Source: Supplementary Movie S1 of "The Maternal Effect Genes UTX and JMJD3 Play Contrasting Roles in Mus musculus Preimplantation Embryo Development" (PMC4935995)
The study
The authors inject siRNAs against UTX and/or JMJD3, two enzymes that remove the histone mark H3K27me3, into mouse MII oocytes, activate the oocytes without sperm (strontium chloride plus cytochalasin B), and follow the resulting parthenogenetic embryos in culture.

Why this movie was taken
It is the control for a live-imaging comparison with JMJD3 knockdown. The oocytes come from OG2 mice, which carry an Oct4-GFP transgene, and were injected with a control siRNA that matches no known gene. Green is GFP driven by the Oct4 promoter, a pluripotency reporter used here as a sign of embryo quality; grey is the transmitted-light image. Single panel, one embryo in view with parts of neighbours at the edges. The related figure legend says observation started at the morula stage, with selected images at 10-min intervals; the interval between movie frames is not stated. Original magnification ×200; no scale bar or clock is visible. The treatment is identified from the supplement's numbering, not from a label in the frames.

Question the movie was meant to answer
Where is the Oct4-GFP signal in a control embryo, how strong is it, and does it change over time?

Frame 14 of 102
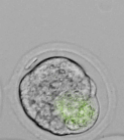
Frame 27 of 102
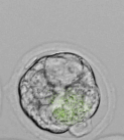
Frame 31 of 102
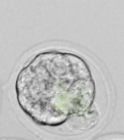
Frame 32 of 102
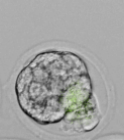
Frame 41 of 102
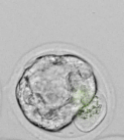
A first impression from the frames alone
The Oct4-GFP domain may be one or a few large, stalled blastomeres rather than the inner cell mass. In the frames, the GFP domain has a rounded, cell-like border at 12-18, a smooth oval outline with no clear internal cell borders at 55-70, and ends as a single smooth ball about a fifth of the blastocyst's width. Granular, GFP-negative tissue lies beside it on the same wall (44-70). A thick GFP-negative mass remains there at 93-102, after the GFP cells are lost. Oct4 is normally broad in the morula and then retained in inner cells. Inference: a blastomere that divided slowly or arrested could have kept maternal or early GFP while its neighbours diluted theirs, and the GFP-negative mass may hold the real inner cells. The reporter would then mark a defective cell in this embryo, not embryo quality. The patches at 27 and lobes at 73 argue for more than one cell.

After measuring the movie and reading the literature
Control embryo's glowing cells round up and burst
In the one control embryo filmed, the Oct4-GFP signal fills only a small patch from the start, breaks up, and ends in a single round ball that bursts within one 10-minute frame; how many cells made up the patch cannot be told.

The tests that would decide this cannot be run: there is no nuclear or membrane label, no lineage protein and no history before the morula. I tried counting GFP peaks instead, but S2's broad inner cell mass gave the same 1-3 peaks as this patch, so that test says nothing. The claim that these are stalled blastomeres is therefore untested.

What is seen, in one control embryo, is still unusual. Oct4 is normally uniform through the morula and then kept in inner cells (review). Here GFP covers only about a quarter of the projected area at the first frame, while the knockdown embryo of Movie S2 starts mostly green. The patch later sits on the blastocyst wall as a smooth oval. At 71-73 it breaks into lobes; by 74 one has become a ball. The ball is about 22% of the blastocyst's width at 80-82, and at frame 83 its GFP is gone and a granular ghost remains. Displayed GFP falls to 0.9% of the previous frame there, against a lowest ratio of 67% in S2. This fits lysis of one membrane-bound body.

Several measurements limit the single-cell idea. The ball holds only 43-80% of the earlier signal, and about 70% of the signal has faded before the burst. There are two lobes at 73 and a brighter sub-domain at 26-28. Missing internal borders mean nothing, since S2's inner cell mass shows none either. The ball's volume matches one 32-cell-stage blastomere, but swelling could explain that. I favour a small inner-cell cluster that failed during imaging (about 45%) over one or a few oversized cells (about 35%). Retained maternal GFP is unlikely (about 5%). Whether the remaining tissue is the true inner cell mass cannot be told: weak GFP returns in it at 94-102, and 'negative' is limited by the display cut.

The paper says GFP lies mainly in the inner cell mass and does not mention the death in the passages read. Figure 6C stops at 710 min, about frame 72, before the ball; Figure 6D stops at the same time, so the cut is not selective. A fixed control in Figure 6B also has one small patch. The nearest known work, PMC4820631, already shows inner cells dying in living mouse blastocysts. What remains is one example: the control embryo of a 'quality' comparison begins with confined GFP and loses it. Nuclear and membrane labels, tracked from the 2-cell stage in several controls, would decide.

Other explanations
1. One or a few oversized, failing cells (the first reader's idea, without a cause), about 35%. For: confined patch in the morula; ball volume 1/30-1/40 of the morula, about one 32-cell-stage blastomere; abrupt end as one membrane-bound compartment. Against: swelling can inflate the ball; two lobes; 43-80% share; no valid cell count. 'Stalled' is not shown.
2. Retained maternal or early GFP in an arrested blastomere, about 5%. For: Oct4 is expressed in oocytes. Against: GFP is broad at the start in S2, so the oddity is GFP missing elsewhere; signal roughly doubles from 36 to 56, though focus confounds it.
3. Other or unresolved cause of patchy GFP (silencing, chromosome loss, early shut-off, display cut), about 15%.
Separate questions, compatible with 1-3:
- GFP-negative mass as the true ICM, about 20%: thick tissue at 91-102 with weak GFP returning; but it thickens as the blastocyst contracts, and the spot may be engulfed debris or a cell coming into focus.
- Imaging damage as trigger of the death: not excluded. S2's GFP cells survived, but imaging doses are not stated.
- Splice or lost channel: under 3%; ball then ghost are continuous and the neighbour keeps GFP.

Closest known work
Nearest: PMC4820631 (opened), live imaging of mouse mosaic embryos; ICM cells disintegrate and are engulfed (apoptosis in 30.9% of ICM cells; 19.5% in the control clone). Same: inner cells die in a surviving blastocyst. Differs: induced aneuploidy, single-cell tracking, no Oct4-GFP. Left as new: only one control parthenogenote with a confined Oct4-GFP patch that ends in a lysing ball.
PMC8085119 (opened): dying mouse blastocyst cells mostly engulfed, about 10% extruded into cavities; secondary necrosis there. Differs: fixed embryos, no Oct4 reporter.
PMC10310642 (opened, abstract passages): human blastocysts expel arrested, mostly abnormal cells. Differs: species, outside the embryo.
PMC4230828 (opened), PMC5064760 (opened): Oct4 uniform through, or nuclear in all examined, morulae; this embryo's GFP is confined.
PMC7290028 (not opened): aneuploid cells removed by autophagy and apoptosis.

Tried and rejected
- Missing internal borders as evidence for one cell: S2's broad ICM shows none either.
- GFP peak count as a cell count: 1-3 in both S1 and S2, so useless.
- My first reading that nearly all GFP moved into the ball and left in one step: narrowed, because the share is 43-80% and most signal is lost before the burst.
- Figure 6C ending early as a selective omission: dropped, because 6D ends at the same time.
- Totals over all frames: exposure alternates, so only matched frames are compared.
- Splice or lost channel: neighbour keeps GFP and the ghost stays.
- Automatic embryo-outline boxes and ring fits at 74 and 76 were unreliable; early embryo diameters were read by eye. A check returned no output and was rerun as 39.
- Ten searches (18-21, 23-26, 28, 29) found no paper with Oct4-GFP confined to stalled blastomeres; search covers titles and abstracts of open papers only.

